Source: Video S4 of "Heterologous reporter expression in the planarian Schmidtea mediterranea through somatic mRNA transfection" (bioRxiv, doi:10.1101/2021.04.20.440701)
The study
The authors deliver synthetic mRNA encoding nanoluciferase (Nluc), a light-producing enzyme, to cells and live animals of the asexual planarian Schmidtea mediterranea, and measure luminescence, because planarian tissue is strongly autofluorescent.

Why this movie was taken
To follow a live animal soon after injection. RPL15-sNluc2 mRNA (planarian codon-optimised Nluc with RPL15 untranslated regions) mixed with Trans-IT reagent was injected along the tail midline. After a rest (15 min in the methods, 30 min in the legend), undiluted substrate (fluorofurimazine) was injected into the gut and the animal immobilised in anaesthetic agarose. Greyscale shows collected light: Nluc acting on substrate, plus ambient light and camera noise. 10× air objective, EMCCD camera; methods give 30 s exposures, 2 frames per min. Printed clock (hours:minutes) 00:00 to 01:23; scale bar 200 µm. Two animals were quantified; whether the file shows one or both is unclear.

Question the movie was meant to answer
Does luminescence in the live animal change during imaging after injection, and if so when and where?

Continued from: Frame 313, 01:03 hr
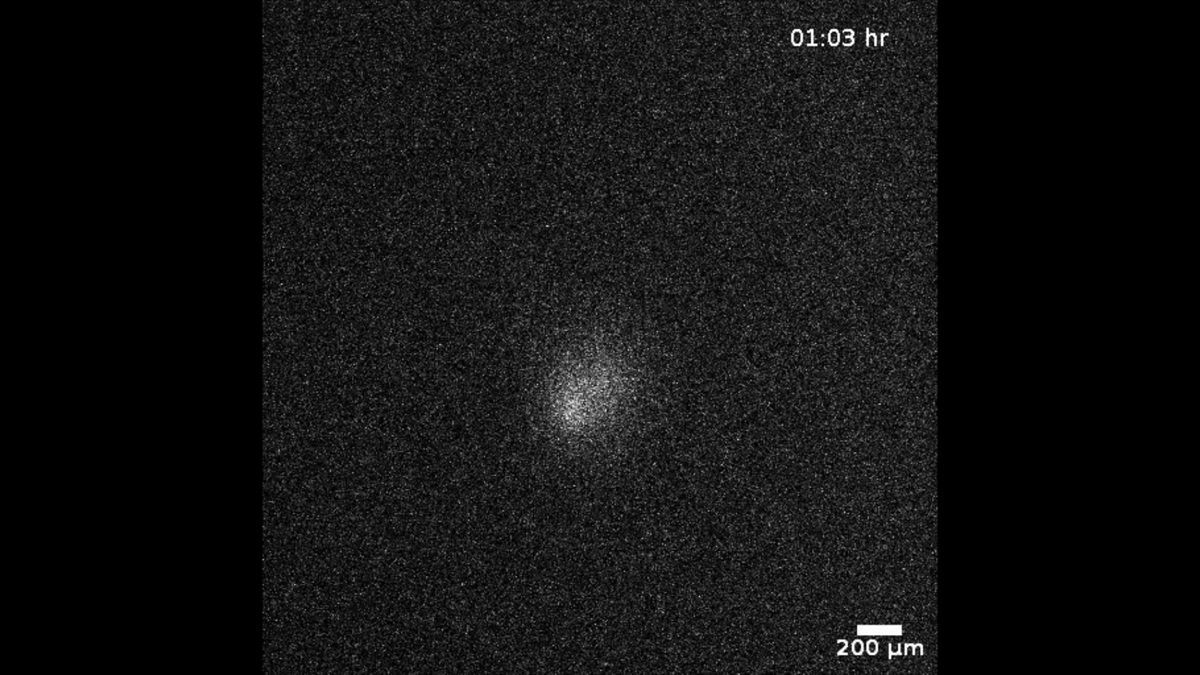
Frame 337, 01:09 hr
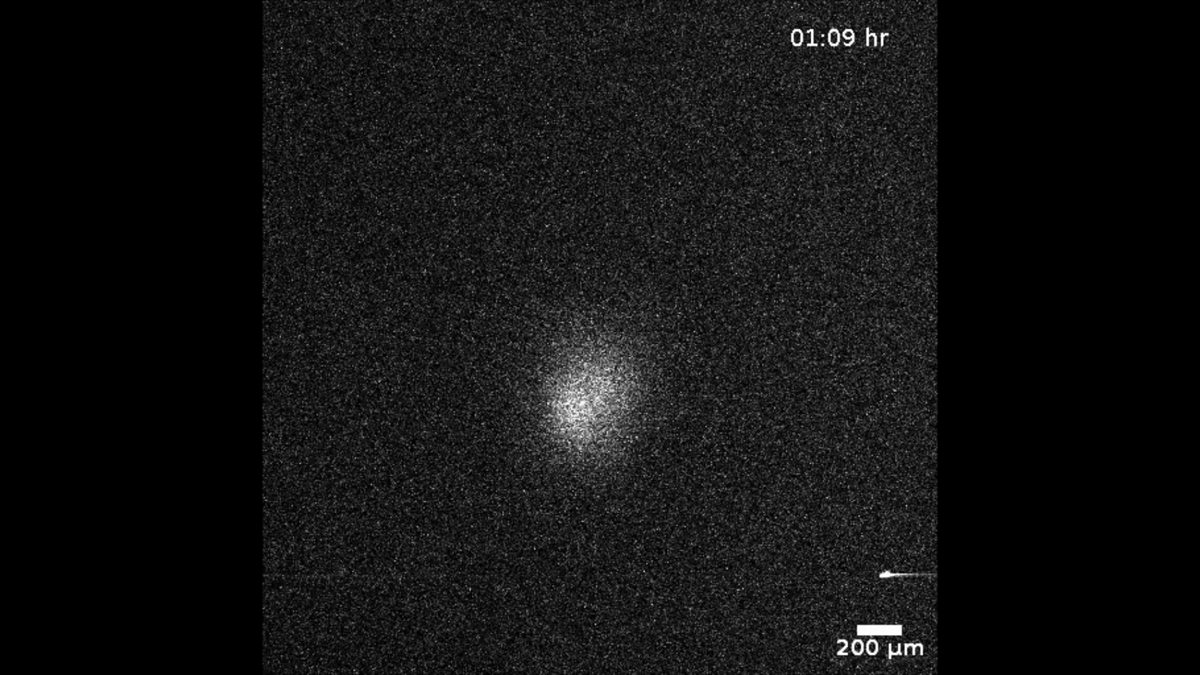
The planarian's cells are still increasing their light output, so Nluc production or substrate supply continues to outpace losses about 1 h 25 min or more after mRNA injection. The glow changes little from 63 to 64 minutes, strengthens by 65–66, and is brighter still at 67–69 while the surroundings stay flat. This continued rise shows that fluorofurimazine is not yet running out at the source, but cannot separate new translation from improving substrate access.

The brighter core keeps its place on one side of the halo, which supports a real local difference in mRNA uptake, depth or substrate supply rather than noise. The core and halo brighten together without the focus travelling, so the same cells probably emit more light that tissue scatters outward. No second focus or gut-branch pattern appears, so wider expression is not evident.

The sharp points at 65 and 68 minutes do not persist, and the streak far from the glow at 69 is probably another camera hit.

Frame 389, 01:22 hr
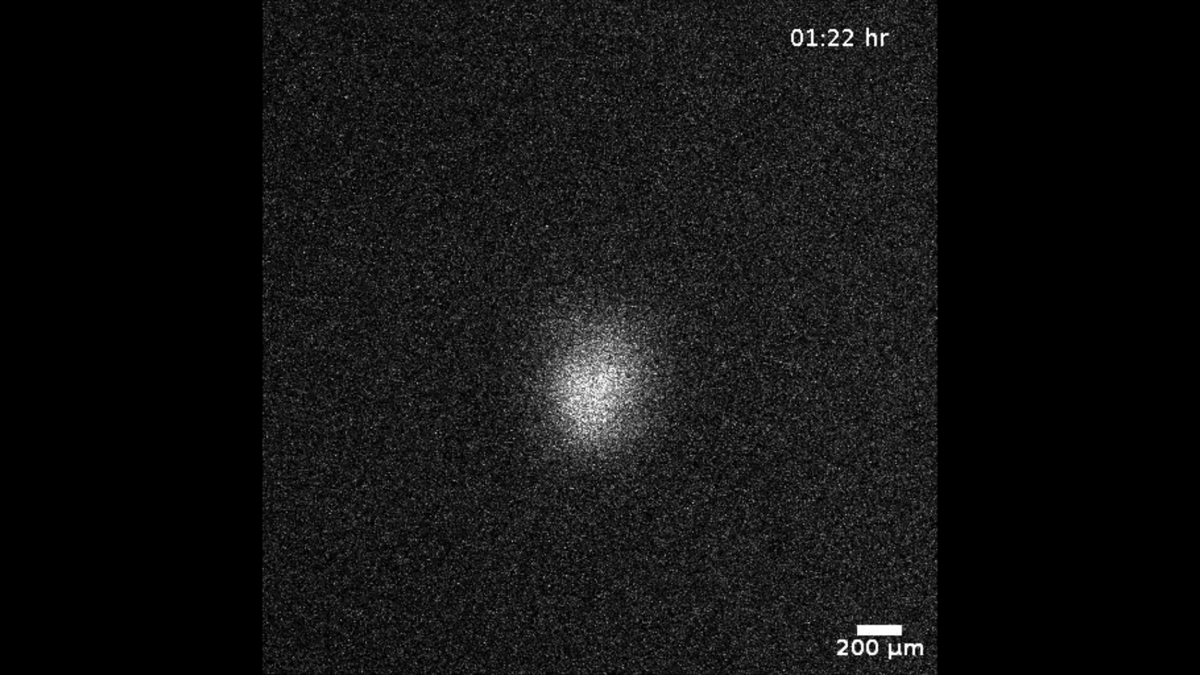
The planarian's cells keep emitting strongly to near the end of the recording, about 1 h 35 min or more after mRNA injection, so active Nluc and substrate still coexist at the source. The steep rise ends at about 70 minutes. The summed light then climbs at only about a fifth of its former pace, yet it does not stop: it is about a fifth higher at 82 minutes than at 69, while the surroundings stay flat. The core is almost nowhere saturated on display, so the slowing is probably real. It suggests that enzyme gain is approaching its losses, or that substrate or oxygen supply is becoming limiting, but this is not yet a plateau.

Much of the late gain comes from a wider glow rather than a much brighter centre, as its width at half height grows from about 350 to 390 µm. The bright core is still off-centre at 73–75 minutes, but by 80–82 it is broader and lies several tens of micrometres nearer the middle of the halo. Cells beside the first core may be catching up in Nluc or substrate; slight body movement could add to the shift. My earlier reading of a fixed local difference was therefore too firm. With no second focus, detectable expression remains local.

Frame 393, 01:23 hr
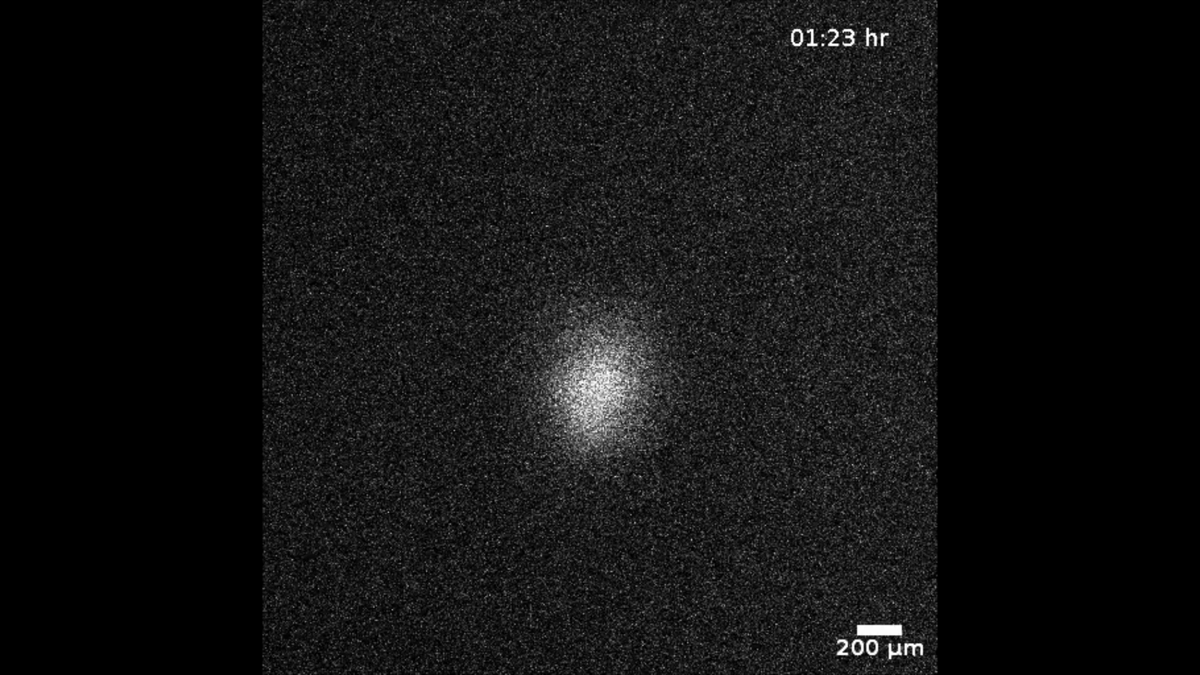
The planarian's cells did not visibly change their light output over this last minute. The glow keeps its brightness, place and broad, more central core, with differences no larger than the noise between exposures. Enzyme and substrate are therefore still meeting in living tissue about 1 h 38 min or more after mRNA injection. One more minute is too short to tell whether the slow climb seen since about 70 minutes has ended.

Over the whole recording, luminescence did rise, becoming detectable at one site at roughly 35–36 minutes, growing steeply to about 70 and then slowly to near the end. That course fits mRNA entering cells near an injection site and being translated there, with Nluc probably accumulating. Slow substrate delivery could have shaped the same curve, and without an mRNA-free animal this movie alone cannot exclude another light source. The focus lies on the midline of the body as last outlined, which agrees with a midline injection, but no landmark proves that this end is the tail, and tissue scatter hides the cell types.

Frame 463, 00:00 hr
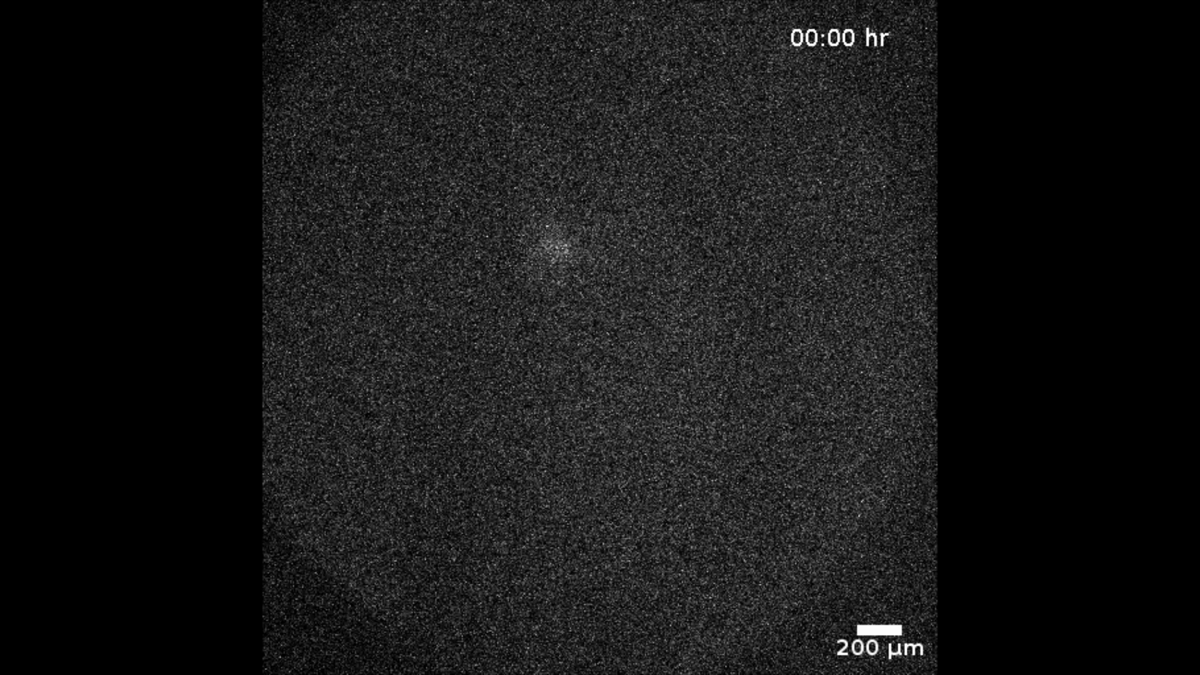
A second animal now takes over and the clock restarts, so the weaker light is not the first planarian losing Nluc. In this animal, some tissue may already be making detectable luminescence at clock zero. A faint, soft-edged focus, roughly 200–300 µm across with a slightly brighter core, stands above its surroundings, whereas the first animal showed none until about 36 minutes.

If this is Nluc, cells near an injection site have probably already taken up and translated mRNA, and substrate has reached them. An earlier start than in the first animal could reflect better delivery, a shallower source, quicker substrate access or a longer wait before imaging; the printed clock does not count from injection. Substrate oxidising on its own where it pooled or leaked is also possible.

The pale disc-shaped background returns, so the set-up probably contributes to it. This is one exposure, so the focus must persist and strengthen before I call it expression.

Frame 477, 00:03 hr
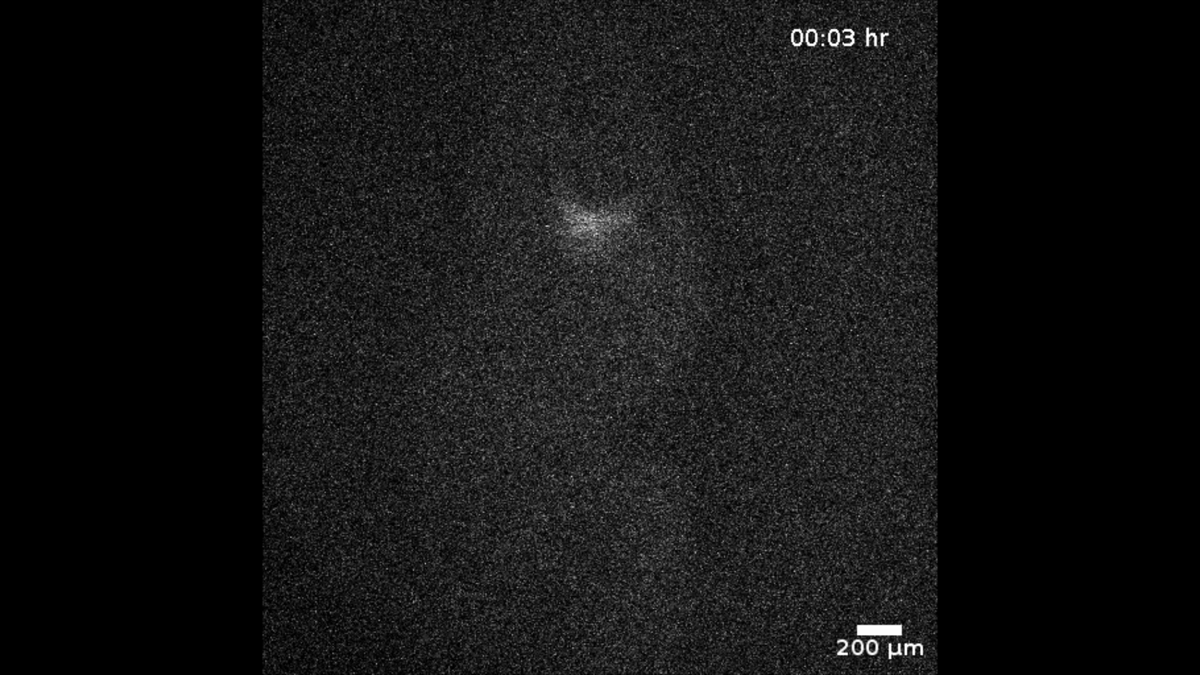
The second animal keeps its luminescent focus for three minutes and brightens there while the background falls, so this source passes the persistence test and Nluc made from the injected mRNA is now a reasonable explanation. Substrate reacting on its own remains possible without an mRNA-free control.

The living body is probably still moving in the agarose. The glow drifts roughly 200 µm in total, far more than the first animal's did, and the faint body outline changes with it. Muscle contraction could carry the source and fold or tilt the tissue, so some of the brightening may come from better focus or a shallower position.

From about two minutes the rounded focus gains a side arm, and by three it is a crescent about 350 µm wide with a second, shorter arm. Neighbouring cells may be starting to emit, or movement may expose light already there; the arms cannot be assigned to gut branches. The rest of the body is now slightly paler than its surroundings, perhaps from scattered light or weak substrate oxidation, so this is not evidence of widespread translation.

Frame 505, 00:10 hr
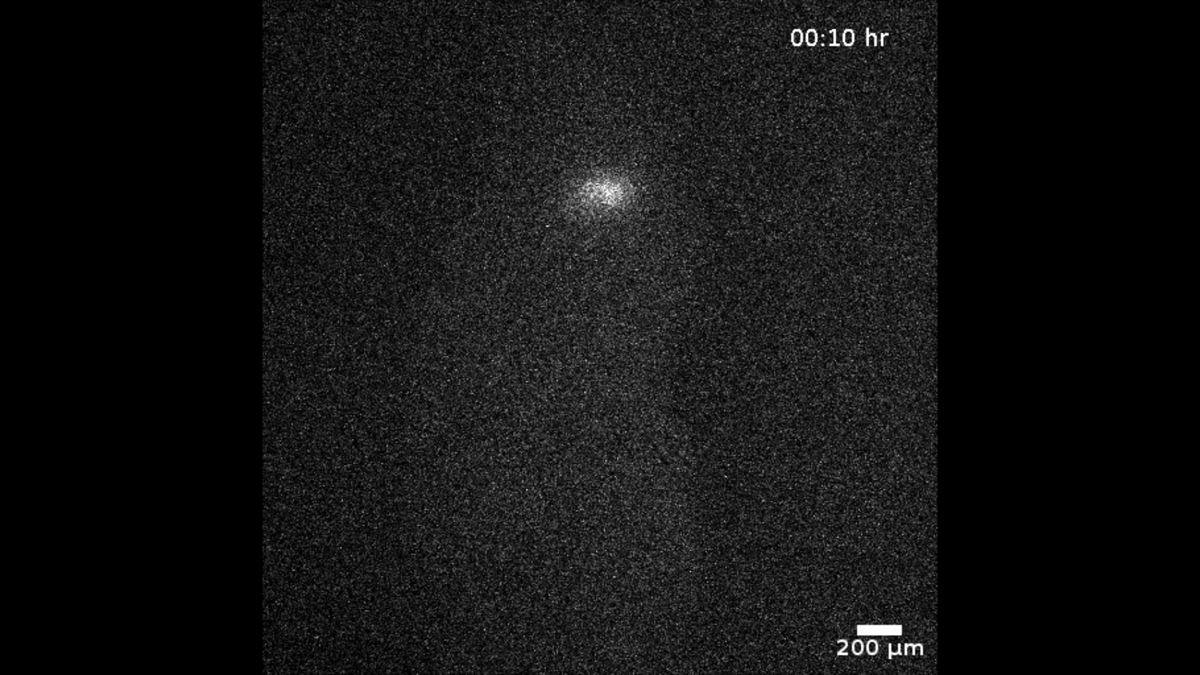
The second animal's tissue is emitting more light from a single focus that is also changing shape, probably because Nluc is accumulating while muscle still moves and folds the body. The crescent becomes a shallow V by 4-5 minutes, flattens by about 7, and is a compact oval roughly 300 µm across by 8. It moves about 150 µm toward the near end of the body, mostly between 5 and 8 minutes, as the indentation along one flank softens.

The arms have merged into the oval rather than lengthened, so my suggestion that neighbouring cells were starting to emit now looks less likely than folding or tilting of tissue already glowing. That compaction could itself raise brightness by concentrating the light.

From 8 to 10 minutes, however, the focus stays nearly in place and its core still brightens modestly while the surroundings stay flat. This fits continuing translation or improving substrate supply better than movement alone, though a change in depth is not excluded.

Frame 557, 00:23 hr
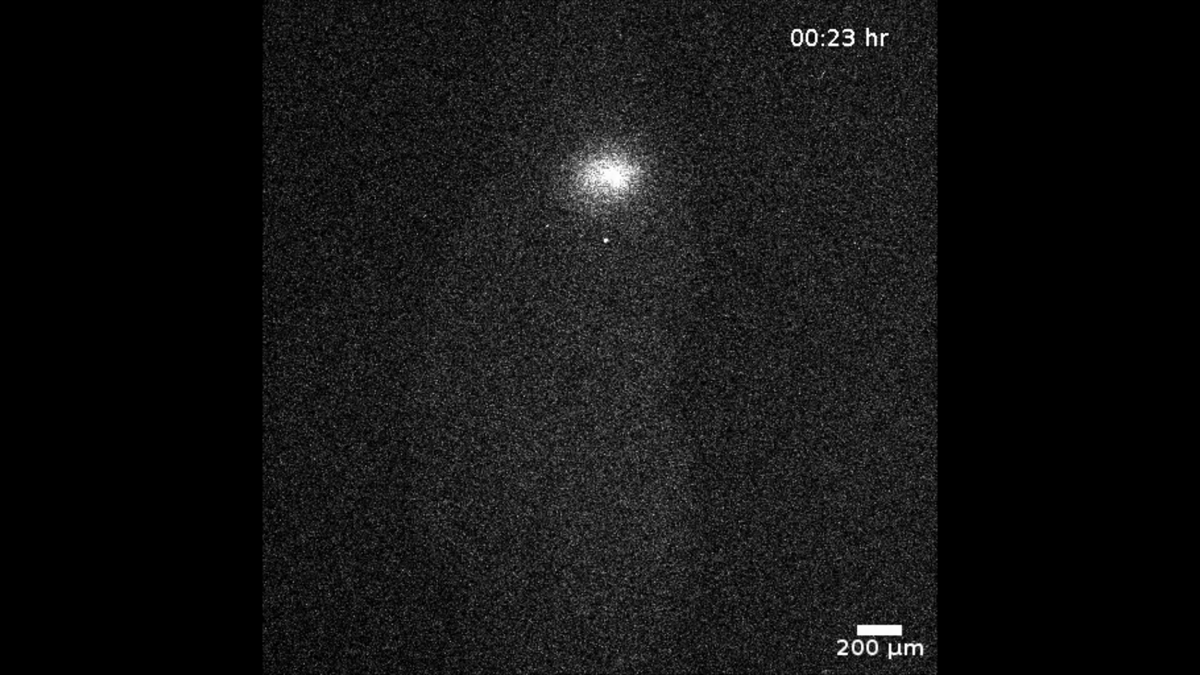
The second animal's cells roughly double their light output, which fits continued Nluc translation, better substrate supply, or both. The glow begins to strengthen between 10 and 12 minutes and climbs fastest up to about 17-18, the steepest rise so far in this animal. It then changes little to 23 minutes, while the surroundings stay flat. Part of the core is now at display white and would hide a further gain there, but the dimmer halo, which is not clipped, levels off too, so the slowing is probably real.

The focus stays a compact oval and drifts only about 80 µm toward the near end of the body, so the earlier folding has largely settled and movement now explains less of the rise. Its halo strengthens with the core during the climb, as expected if tissue scatters more light from the same cells.

The rest of the body stays faintly and fairly evenly pale, without brightening while the focus doubles. Scatter from that source, which I suggested earlier, is therefore less likely than weak substrate oxidation or residual ambient light. The new sharp point beside the focus needs to persist before it could count as a cell.

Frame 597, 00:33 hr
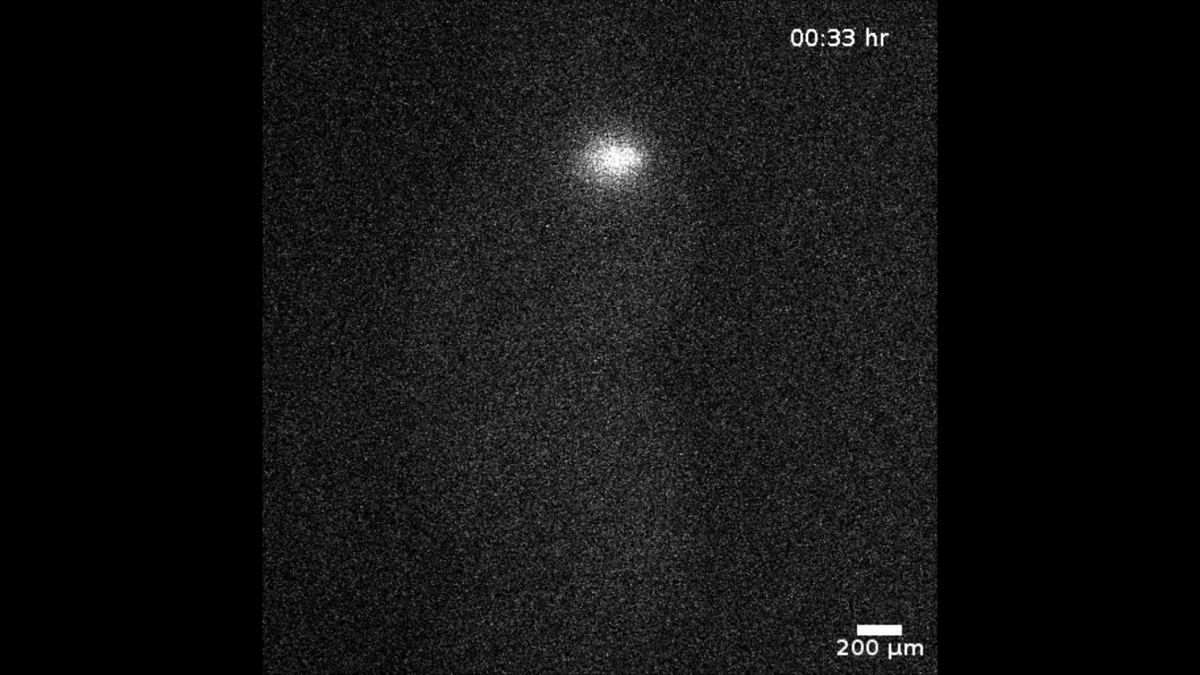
The second animal's cells have stopped gaining light output, so Nluc production and substrate supply are now roughly balanced by losses. The glow peaks at about 25-26 minutes, dips by some 15% around 29-30, and recovers to about a tenth below its peak by 33. The dimmer halo follows the same course and does not widen, so display white in the core is not hiding a continued rise. The first animal also slowed late in its recording. Enzyme could be nearing steady state as mRNA is degraded, or substrate or oxygen could be limiting; light alone cannot separate these.

The focus keeps drifting smoothly toward the near end of the body, by about 75-80 µm, while the faint flank outline shifts a little. The drift is quickest as the glow dips, so a small change in depth or tilt may explain the dip. Slow muscle relaxation or settling in the agarose probably carries the source, since its compact oval shape hardly changes. Detectable expression therefore remains local, with no second focus.

The sharp point beside the focus was gone by 25 minutes, so it was probably a camera hit.

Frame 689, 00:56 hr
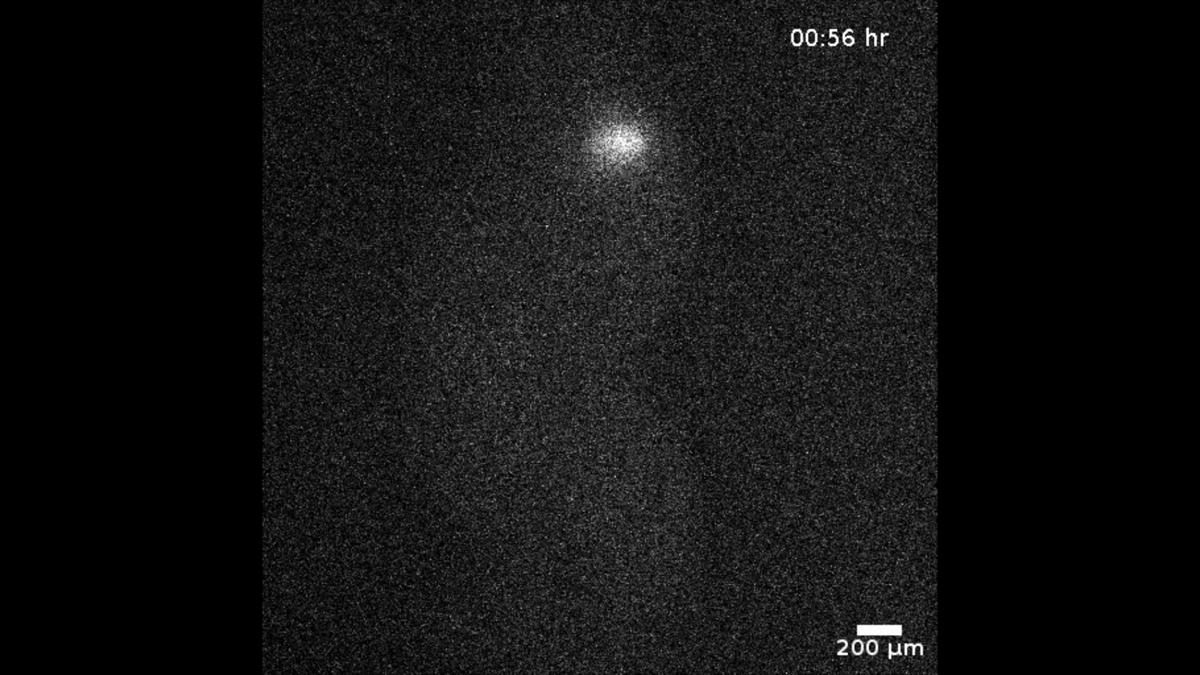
The second animal's glowing cells are now losing light output, so the balance I inferred at 33 minutes has tipped towards loss. The focus holds nearly steady to about 41-45 minutes, then dims gradually; by 56 minutes its near-white core has shrunk and its halo is weaker. The rest of the body stays about as faintly pale, so the decline is local rather than a general drop in ambient light or camera gain.

Because Nluc is stable in other systems, decay of the mRNA alone should flatten the curve rather than pull it down this soon. Fluorofurimazine running down around the source is therefore the likelier cause, although Nluc inactivation during catalysis, enzyme loss or limited oxygen could contribute.

The focus also creeps about 70 µm farther toward the near end of the body, so a change in depth or tilt may account for some of the dimming. It does not break up or spread, so there is no sign that the light has been redistributed to other tissue.

